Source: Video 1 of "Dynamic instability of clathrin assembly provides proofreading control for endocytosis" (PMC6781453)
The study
The authors shear cultured PTK2 cells by sonication so that only the basal plasma membrane remains on the glass, add brain extracts or purified coat proteins to these membrane sheets, and test how clathrin coat formation and cargo sorting are related.

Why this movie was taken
It is part of the basic description of the cell-free reaction. A membrane sheet is supplied with porcine brain cytosol containing fluorescent clathrin (Clathrin-AF555), which reports where clathrin is. The sheets in this part of the study were stripped of their own clathrin with Tris-HCl beforehand; the caption does not repeat this for the movie. Single-channel TIRF imaging, so only signal close to the glass is seen; contrast appears inverted (dark = fluorescence). One panel, 5 s per frame, with a clock in seconds at top left; the last frame reads 900 s. According to the methods for time-lapse imaging, the perfusion pump starts 10 frames after imaging begins. Scale bar 10 µm.

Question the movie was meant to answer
What does labelled clathrin do on the membrane sheet once cytosol is supplied, where, and with what timing?

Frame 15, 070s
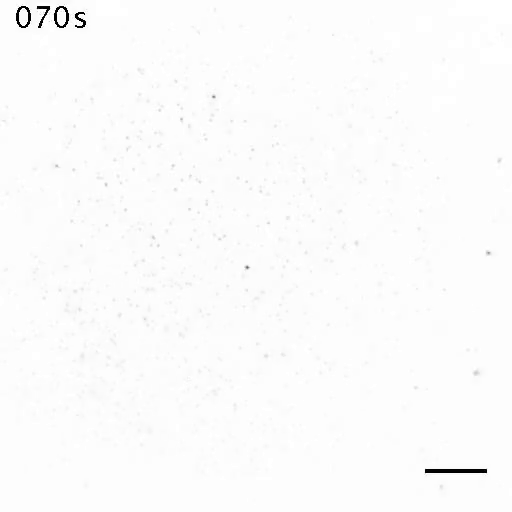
The system is the basal plasma membrane of a PTK2 cell, left on the glass with its cytosolic face open to the bath. In intact cells, the adaptor AP2 binds PI(4,5)P2 and the sorting signals of cargo receptors on this face (PMC7375805), then recruits three-legged clathrin triskelia. These polymerise into a lattice that gathers cargo and helps form a vesicle, and Hsc70 with auxilin later takes the coat apart. Here the sheet keeps its lipids and cargo receptors but was probably stripped of its own coats, so brain cytosol must supply clathrin, adaptors and other soluble factors. The experiment asks where clathrin binds, how fast, and whether it stays.

Labelled clathrin has only just reached the membrane. The field is almost blank through 55 s, and at 60 s a faint, even signal rises over membrane and glass alike, about 10 s after the pump should have started. That probably marks cytosol arriving. The first separate puncta follow by 65 s, and by 70 s a few hundred faint ones are scattered over a broad area that is probably the sheet, thinning toward the surrounding glass. They were not visible before cytosol came, so they are either the first small assemblies or particles delivered with it. The few much stronger spots, some beyond the sheet and some gone by the next frame, are more likely aggregates. No extended clathrin structures have formed.

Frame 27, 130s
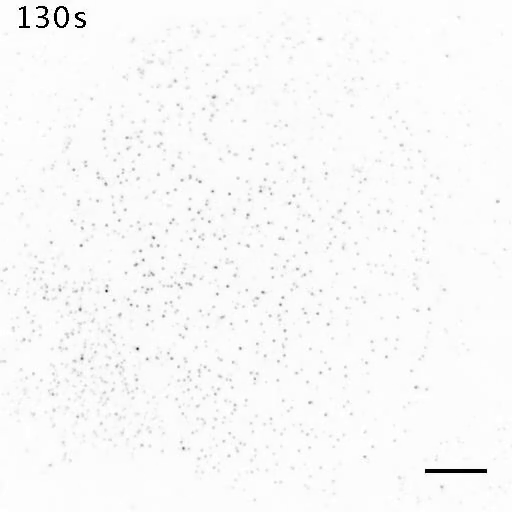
Clathrin is now assembling on the membrane at many separate sites. Between 70 and 130 s, hundreds of puncta emerge and steadily strengthen across the sheet, while few appear on the glass beyond it, so the membrane is supplying something clathrin needs, probably PI(4,5)P2 and cargo to which cytosolic AP2 binds. Many sites are detectable by about 100 s and then mainly intensify in place, as expected if early nucleation is followed by triskelia joining fixed lattices. Rising clathrin concentration as cytosol washes in could contribute to this pace.

Many faint puncta from 70 s gain signal at the same positions, which favours early assemblies over inert particles. Some strong early spots have vanished, while others appear abruptly and stay, more like aggregates landing than gradual growth. One side of the sheet, or perhaps an adjoining sheet, carries denser, weaker puncta, suggesting more initiation sites with less clathrin each. Widespread coat loss is not evident.

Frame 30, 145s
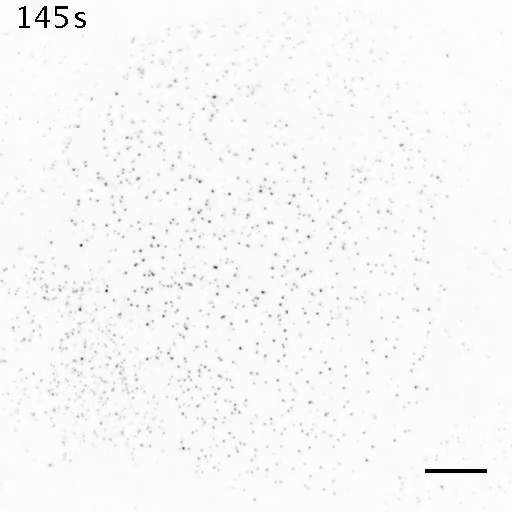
Clathrin keeps accumulating at sites already established by 130 s, so growth of existing assemblies now seems to outweigh founding of new ones. Across the central sheet, most puncta keep their positions and spacing, including small rows and clusters, while many grow modestly stronger within 15 s. This supports triskelia joining lattices anchored to the membrane, probably through AP2, rather than assemblies drifting together and fusing. Still-rising clathrin in the bath could also contribute. The puncta remain near the resolution limit, so their signal reports clathrin amount but not whether a lattice is flat or curved.

One of the strongest spots at 130 s has vanished, while another strong one has appeared where little was visible before. That corrects my suggestion that abrupt arrivals stay: some are transient, probably loosely attached aggregates. Their exchange contrasts with the steady gain of ordinary puncta, which show no widespread uncoating. The denser side region still carries weaker puncta.

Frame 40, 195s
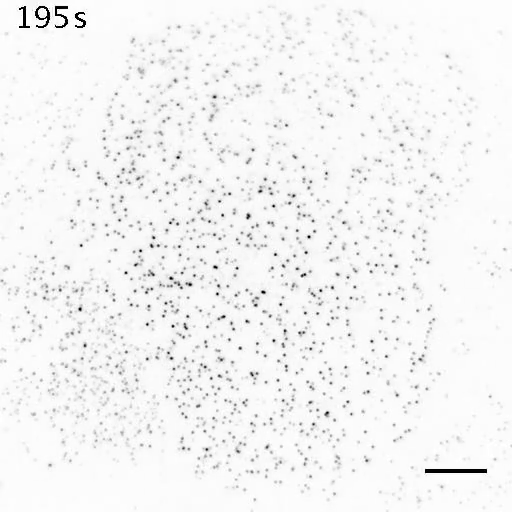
Clathrin is still loading onto the membrane, with no sign of a plateau by 195 s. Most puncta that were present at 145 s hold their positions and become clearly stronger, and a row in the central sheet gains signal as separate spots rather than fusing. This fits triskelia continuing to join anchored lattices.

Fainter puncta also emerge between established ones and toward the upper margin, so my view that founding had largely given way to growth was too strong. They are either late nucleations or earlier sites only now detectable. The membrane between puncta stays nearly free of clathrin, suggesting cooperative assembly, in which clathrin and adaptors stabilise each other at a site, rather than uniform coating.

Growth is uneven: the dense side region still carries weaker puncta right beside strong ones. Adjoining membrane with different adaptor-binding capacity or many small sites could explain this, though uneven TIRF illumination may contribute. Coat loss is still not widespread, so gain outpaces any disassembly.

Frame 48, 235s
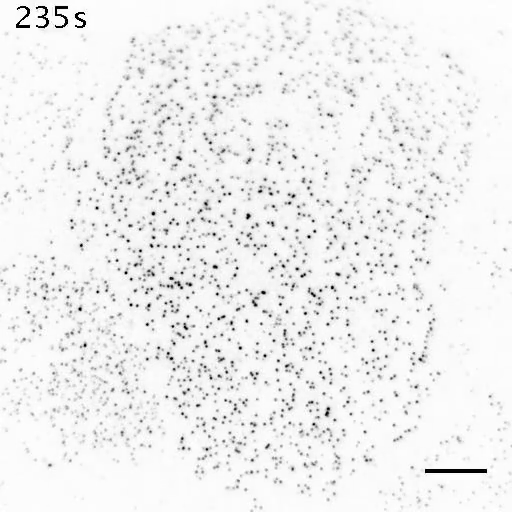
The membrane is still recruiting clathrin at 235 s, and the gain now shows most plainly in weakly coated areas. Toward the upper margin, puncta that were barely detectable at 195 s are stronger, and faint ones emerge between them, outlining the sheet more clearly against the nearly empty glass. Sites there probably nucleated later or grow more slowly, though a slower rise of cytosol or weaker illumination could also delay them. Many central puncta strengthen too, but the strongest change less. Their lattices may be approaching a size limit, or the display may be saturating.

Sites hold their positions, including the central row and a chain along one side margin, so coats remain anchored as they grow. A few patches in the upper sheet stay almost clathrin-free, suggesting membrane lacking adaptor-binding sites or lying too far from the glass to be seen.

One strong central spot appears within a single 5 s step and persists to 235 s, more like a landing aggregate than lattice growth. Widespread uncoating is still not evident.

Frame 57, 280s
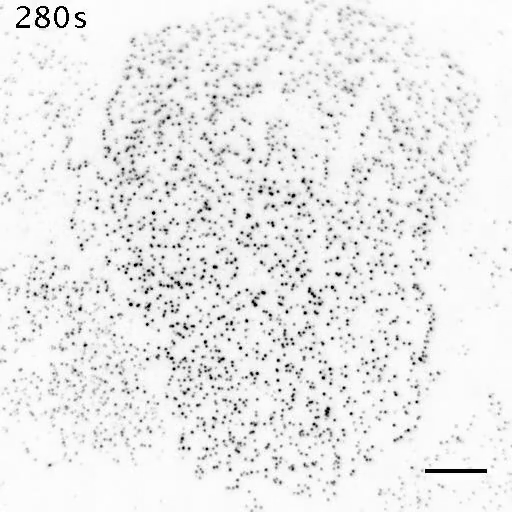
Clathrin loading continues steadily through 280 s. Across the central sheet, puncta strengthen gradually at fixed positions. Faint, intermediate and fairly strong ones gain similar amounts of signal, so weak sites rise most in proportion without actually catching up. Only the strongest fifth barely change, and many of those sit at or near the display limit. The movie therefore gives no clear sign that older lattices have reached a size limit; triskelia probably still join coats of all ages.

Some faint puncta emerge between established ones, so late nucleation probably continues. The almost clathrin-free patches in the upper sheet remain largely empty even as their borders strengthen, so they are not simply lagging; that membrane probably lacks adaptor-binding sites, is missing, or lies beyond TIRF reach.

Puncta beyond the upper side margin also strengthen steadily in place, suggesting a neighbouring membrane sheet rather than deposits on bare glass. The dense side region still carries weaker puncta. Crowded rows remain resolvable as separate spots in many places, and no widespread coat loss is visible.

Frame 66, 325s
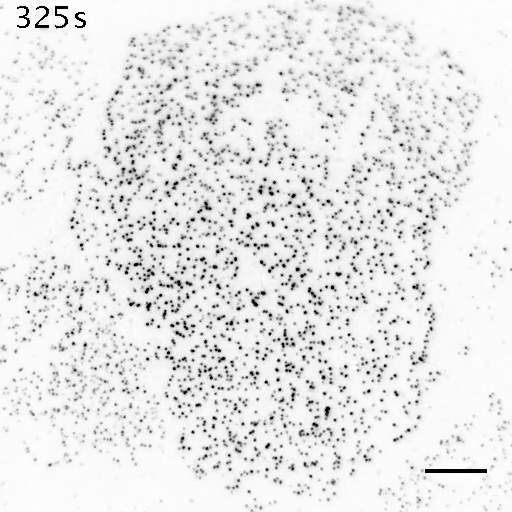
The membrane is still loading clathrin briskly. Over these 45 s, the isolated coats that stay below the display limit gain nearly a quarter more signal on average, only a little slower than before. The strongest puncta seem static, but many are at the top of the display range, so they cannot show whether their lattices have stopped growing. New puncta also become detectable between them, while the large gaps in the upper sheet remain nearly empty. Continued clathrin supply has not made that area competent for assembly.

Persistence is now informative. In other cells, canonical pits last about one minute, whereas flatter plaques on the adherent surface last several minutes (PMC2731173). Here most sites established by 130 s remain more than three minutes later, so most coats are probably not completing a quick cycle of vesicle release and uncoating. They may be plaque-like, or scission or Hsc70-auxilin activity may be limited, or glass adhesion may resist bending. Steady position does not mean a static lattice: triskelia could exchange unseen between coat and cytosol.

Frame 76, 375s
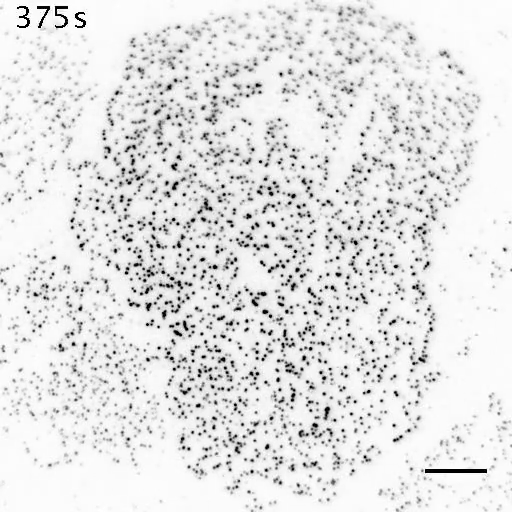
Clathrin loading is slowing but has not stopped. Over these 50 s unsaturated coats gain roughly 15% more signal, and the total on the main sheet rises by about the same fraction, a smaller step than before. The upper sheet gains proportionally more. Many of the strongest central coats appear unchanged, but they are at the display limit and cannot report further growth. Puncta keep becoming detectable between established coats, and they clearly outnumber the few sites that fade, so nucleation still exceeds loss.

The coats stay spot-like: they neither spread into continuous lattice nor invade the empty gaps, even though cytosolic clathrin is presumably still available. Something local therefore probably limits each coat. AP2 and cargo around it may be used up, or the lattice may curve until its edge has little room for more triskelia. A slower net gain could also mean that loss of triskelia from existing coats is starting to offset arrival. Photobleaching may hide some gain. Widespread coat loss is still absent.

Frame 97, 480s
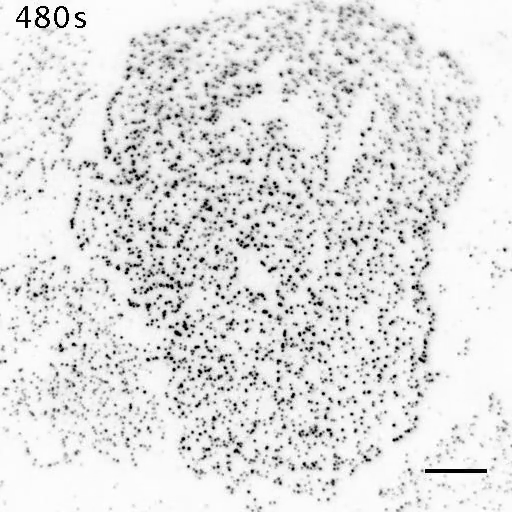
Clathrin on the main sheet reaches its maximum near 450 s and then turns over into decline. From 375 s it rises about another tenth, new puncta bringing the coats to their greatest number, and by 480 s it has slipped slightly. The upper sheet and the lower neighbouring sheet gain nearly a fifth over the same period, so the turning point is not simultaneous everywhere.

Some established coats already lose clathrin before the peak. A strong pair in the lower central sheet falls to a faint remnant between about 400 and 450 s, and an elongated assembly nearer the lower margin shrinks from about 400 s, losing roughly half its strong area by 480 s. Nearby sites stay strong or grow, so photobleaching or a focus shift does not explain these losses well. Local disassembly, possibly by Hsc70 and auxilin, fits better, though vesicle release, a coat rising out of the TIRF field, or aggregate detachment could account for individual cases.

The maximum therefore reflects gain and loss at different sites, not a halted reaction. This weakens my suggestion that release or uncoating is generally blocked. After 450 s, coats that weaken strongly begin to outnumber those that gain, but most change little.

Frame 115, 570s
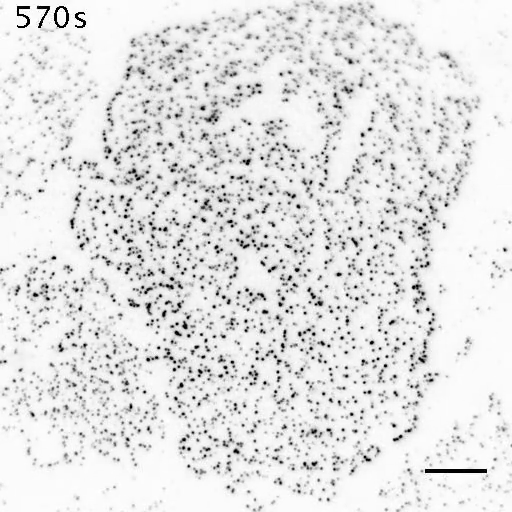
Clathrin loss now outpaces gain across the main sheet, moving the reaction from its peak into slow net decline. Over these 90 s the central and upper sheet each lose just over a tenth of their signal. Among isolated coats, about a fifth weaken by more than 30% and about one in twenty empties, while a similarly small share strengthens and some new coats form. A tight cluster above the central gap fades progressively, and a curved row beside the gap loses several members.

The lower neighbouring sheet still gains slightly under the same bath, so decline is not yet general. Coats within the main sheet do not decline in step either: some remain strong beside fading neighbours. This favours asynchronous loss, possibly Hsc70-auxilin disassembly, with some renewed assembly. Vesicle release is possible. So is invagination: in a related PTK2-sheet assay with ATP and a non-hydrolysable GTP analogue, coated pits grow away from the membrane on tubules (PMC4161027), which would dim them in TIRF. Photobleaching may add to the general dimming, though it would not readily explain such divergence.

The surviving coats hold their positions and the large gaps stay empty, so clathrin released from coats does not visibly reassemble there.

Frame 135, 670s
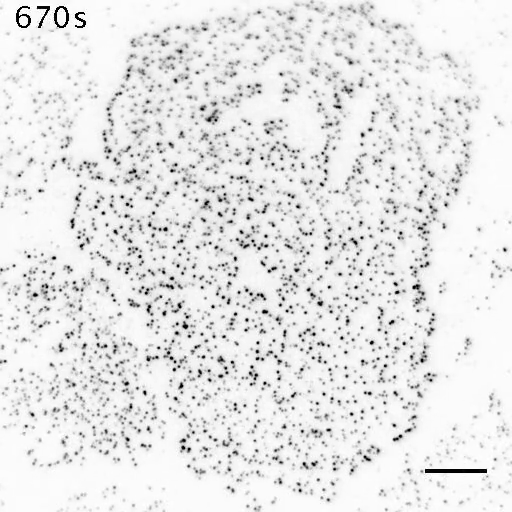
The main sheet keeps losing clathrin coat by coat, so the slow net decline continues without becoming a synchronous collapse. Between 570 and 670 s its central and upper regions thin gradually. The curved row beside the central gap breaks into fewer, weaker puncta, and the cluster above the gap also fades, while some strong coats nearby stay in place.

The neighbouring sheet on the lower side changes much less, although it shares the same bath. Photobleaching or falling clathrin in the bath would therefore not easily explain the whole decline, though uneven illumination weakens that comparison. Coats probably differ in age, lattice curvature or adaptor content, and so in their exposure to Hsc70-auxilin. Vesicle release remains possible, and clathrin alone cannot separate it from uncoating in place.

Faint puncta persist or emerge among the survivors, so some reassembly may continue, but too little to replace what is lost. The large gaps remain empty.

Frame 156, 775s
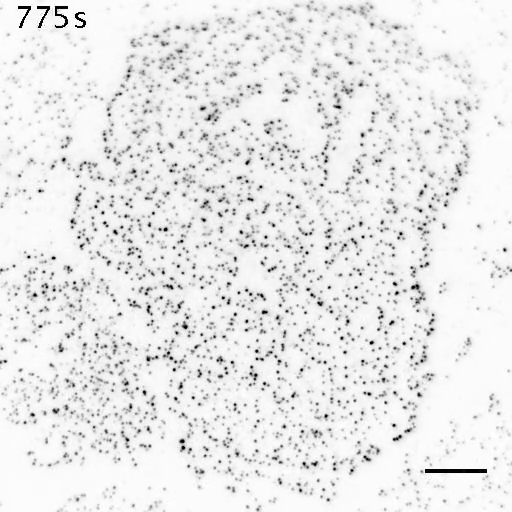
The main sheet keeps giving up clathrin gradually between 670 and 775 s, with no sudden phase of uncoating. It loses about another 15% of its signal. Across its central region many coats weaken in place and some fade out, while a scattering of strong ones, including a compact pair and members of the chains along the side margin, stay nearly unchanged.

Much of this change is now a modest, shared dimming, and the neighbouring sheet on the lower side also weakens slightly, by about 5%. Photobleaching could therefore contribute more than I allowed at 670 s. Less labelled clathrin in the bath is a weaker explanation, because the faint background over bare glass does not fall. Site-by-site losses beside persistent coats still point to some local disassembly, perhaps by Hsc70-auxilin, to vesicle release, or to coats rising out of the TIRF field.

The survivors may be flat or strongly adaptor-anchored lattices that resist uncoating, although triskelion exchange could also maintain them. Faint puncta remain between them, but neither these nor the empty gaps show renewed assembly large enough to offset the loss.

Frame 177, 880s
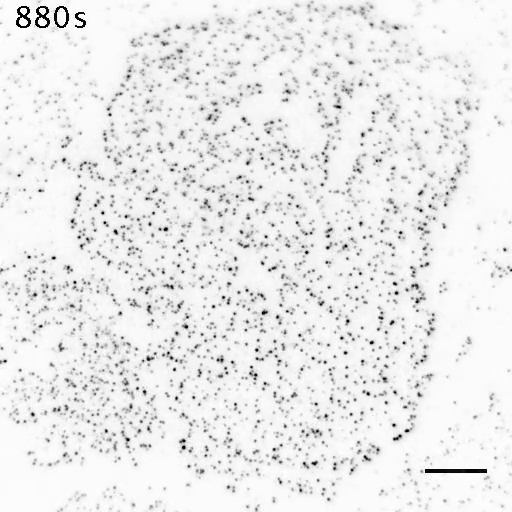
The clathrin coats continue their slow, uneven decline between 775 and 880 s, without reaching a clear new steady state. In the main sheet, a dense cluster facing the lower neighbouring sheet weakens progressively and loses several members, while strong coats in the central sheet and a compact group at the lower margin persist. The neighbouring sheet now dims noticeably too, by nearly a tenth, so its apparent stability at 670 s was probably a delay rather than resistance.

Decline across both sheets is compatible with photobleaching, while the steady background over glass argues against labelled clathrin running out in the bath. The divergence between close neighbours still points to local disassembly, perhaps by Hsc70-auxilin, vesicle release, or coats rising out of the TIRF field. Loss is not the only process: about 3% of isolated coats gain more than 30% and a few new ones form. One coat at the edge of an upper gap nearly doubles within a single 5 s step at 870 s after slowly fading, which looks more like a clathrin particle landing than a lattice regrowing.

Many coats remain as fixed, separate puncta and the large gaps stay empty, so where clathrin sits still seems to be set by the membrane, even as the amount at each site falls.

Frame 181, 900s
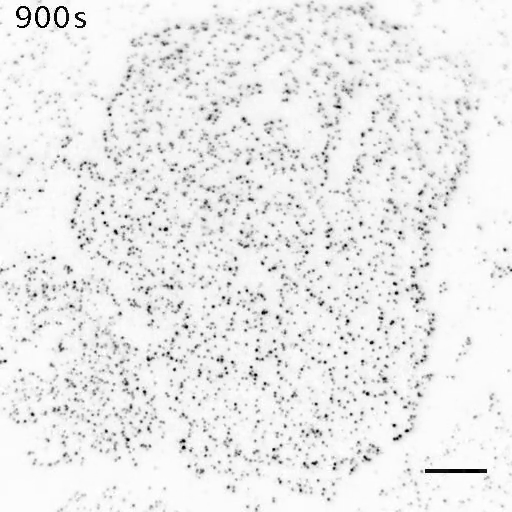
The clathrin coats keep declining slowly over these last 20 s. By eye, strong and weak puncta keep their positions and relative strengths and the gaps stay empty, but isolated coats lose about 3% of their signal on average, much as in the preceding minute. The movie therefore ends before a new steady state.

Across the movie, clathrin from the cytosol assembles at many fixed membrane sites, accumulates to a maximum near 450 s on the main sheet and then declines unevenly. Isolated coats that eventually empty mostly hold more than half their maximum for several minutes, longer than the one minute of canonical pits in other cells and closer to plaques (PMC2731173). Assembly thus proceeds readily here while release or disassembly is slow or incomplete. When those coats do empty, the fall typically takes about a minute and only about a tenth vanish within 15 s. That favours gradual disassembly or slow withdrawal from the TIRF field over sudden vesicle departure for most of them. My preference for Hsc70-auxilin remains a guess, and bleaching probably adds to the shared dimming. Seeing AP2, cargo and membrane alongside clathrin would help distinguish uncoating from vesicle release and show what sets the sites.

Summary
The basal membrane of a sheared PTK2 cell exposes its cytosolic face, so brain cytosol can supply clathrin. In other work, AP2 binds PI(4,5)P2 and cargo there (PMC7375805) and recruits triskelia into lattices. Labelled cytosol appears to arrive at 60 s, when a faint signal rises over membrane and glass alike, and separate clathrin puncta follow by 65 s. By 130 s about a thousand puncta have assembled. They grow at fixed positions while new ones keep joining, so nucleation and growth overlap. Loading slows after about 350 s and the main sheet peaks near 450 s, with coats densely packed but still spot-like. It then loses nearly half its signal by 900 s. Among isolated coats, about half of the lost signal comes from coats that empty and half from survivors that dim, and a smaller number of new coats form. Close neighbours are hardly more alike in their loss than distant ones, which suggests local disassembly, vesicle release, or coats rising out of the TIRF field; bleaching could add shared dimming. About half of the sites occupied at 195 s are still occupied near the end.

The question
Once cytosol arrives, clathrin assembles within seconds as many discrete, immobile puncta on the membrane and hardly at all on the surrounding glass. Net loading lasts about six and a half minutes and is followed by slow, partial loss that has not ended at 900 s. The movie answers where and when clearly for the main sheet. It answers what clathrin does only partly: assembly and net loss are visible, but not lattice shape, triskelion exchange, cargo capture, vesicle release or uncoating. In another movie of the study, coats carrying the same label do not decline through 605 s, so the decline here may depend on the sheet, the preparation or the illumination. There, sparse single clathrin molecules come and go, which fits exchange, although bleaching also ends such signals. Without a no-cytosol control or a membrane marker, the requirements and sheet boundaries remain inferred.

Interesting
1. Sheets sharing one bath follow different schedules. The lower neighbouring sheet peaks near 565 s, almost two minutes after the main sheet, and keeps more of its clathrin; puncta beyond it appear only after about 400 s. In the study's cargo movie, adjoining sheets also differ, one keeping its receptor clusters to 900 s while another largely loses them. Lipid or adaptor-binding capacity may differ, or delivery and illumination may be uneven. Timing difference: fairly sure; cause: unsure. Test with a PI(4,5)P2 probe, a soluble dye to time delivery and many sheets.

2. Clathrin lines the side margin and the borders of the gaps in chains that remain prominent at 900 s. The side margin as a whole keeps about the same share of its peak (two thirds) as the nearby interior, so the edge does not clearly stabilise coats. Edge curvature or retained cortex could still favour their formation. Pattern: fairly sure; enrichment: unsure. Test by quantifying density and lifetime against distance from the edge, with membrane and actin labels.

3. The cores of the upper gaps stay almost empty throughout, while a band near the upper side corner of the sheet thins after about 450 s. In the cargo movie, other sheets have sharply bounded, membrane-free holes before cytosol arrives, so holes are the likeliest explanation for the gaps, though former adhesions or lifted membrane remain possible. The thinning could be regional uncoating or detachment. Pattern: fairly sure; cause: unsure. Test with membrane dye, paxillin and reflection interference imaging.

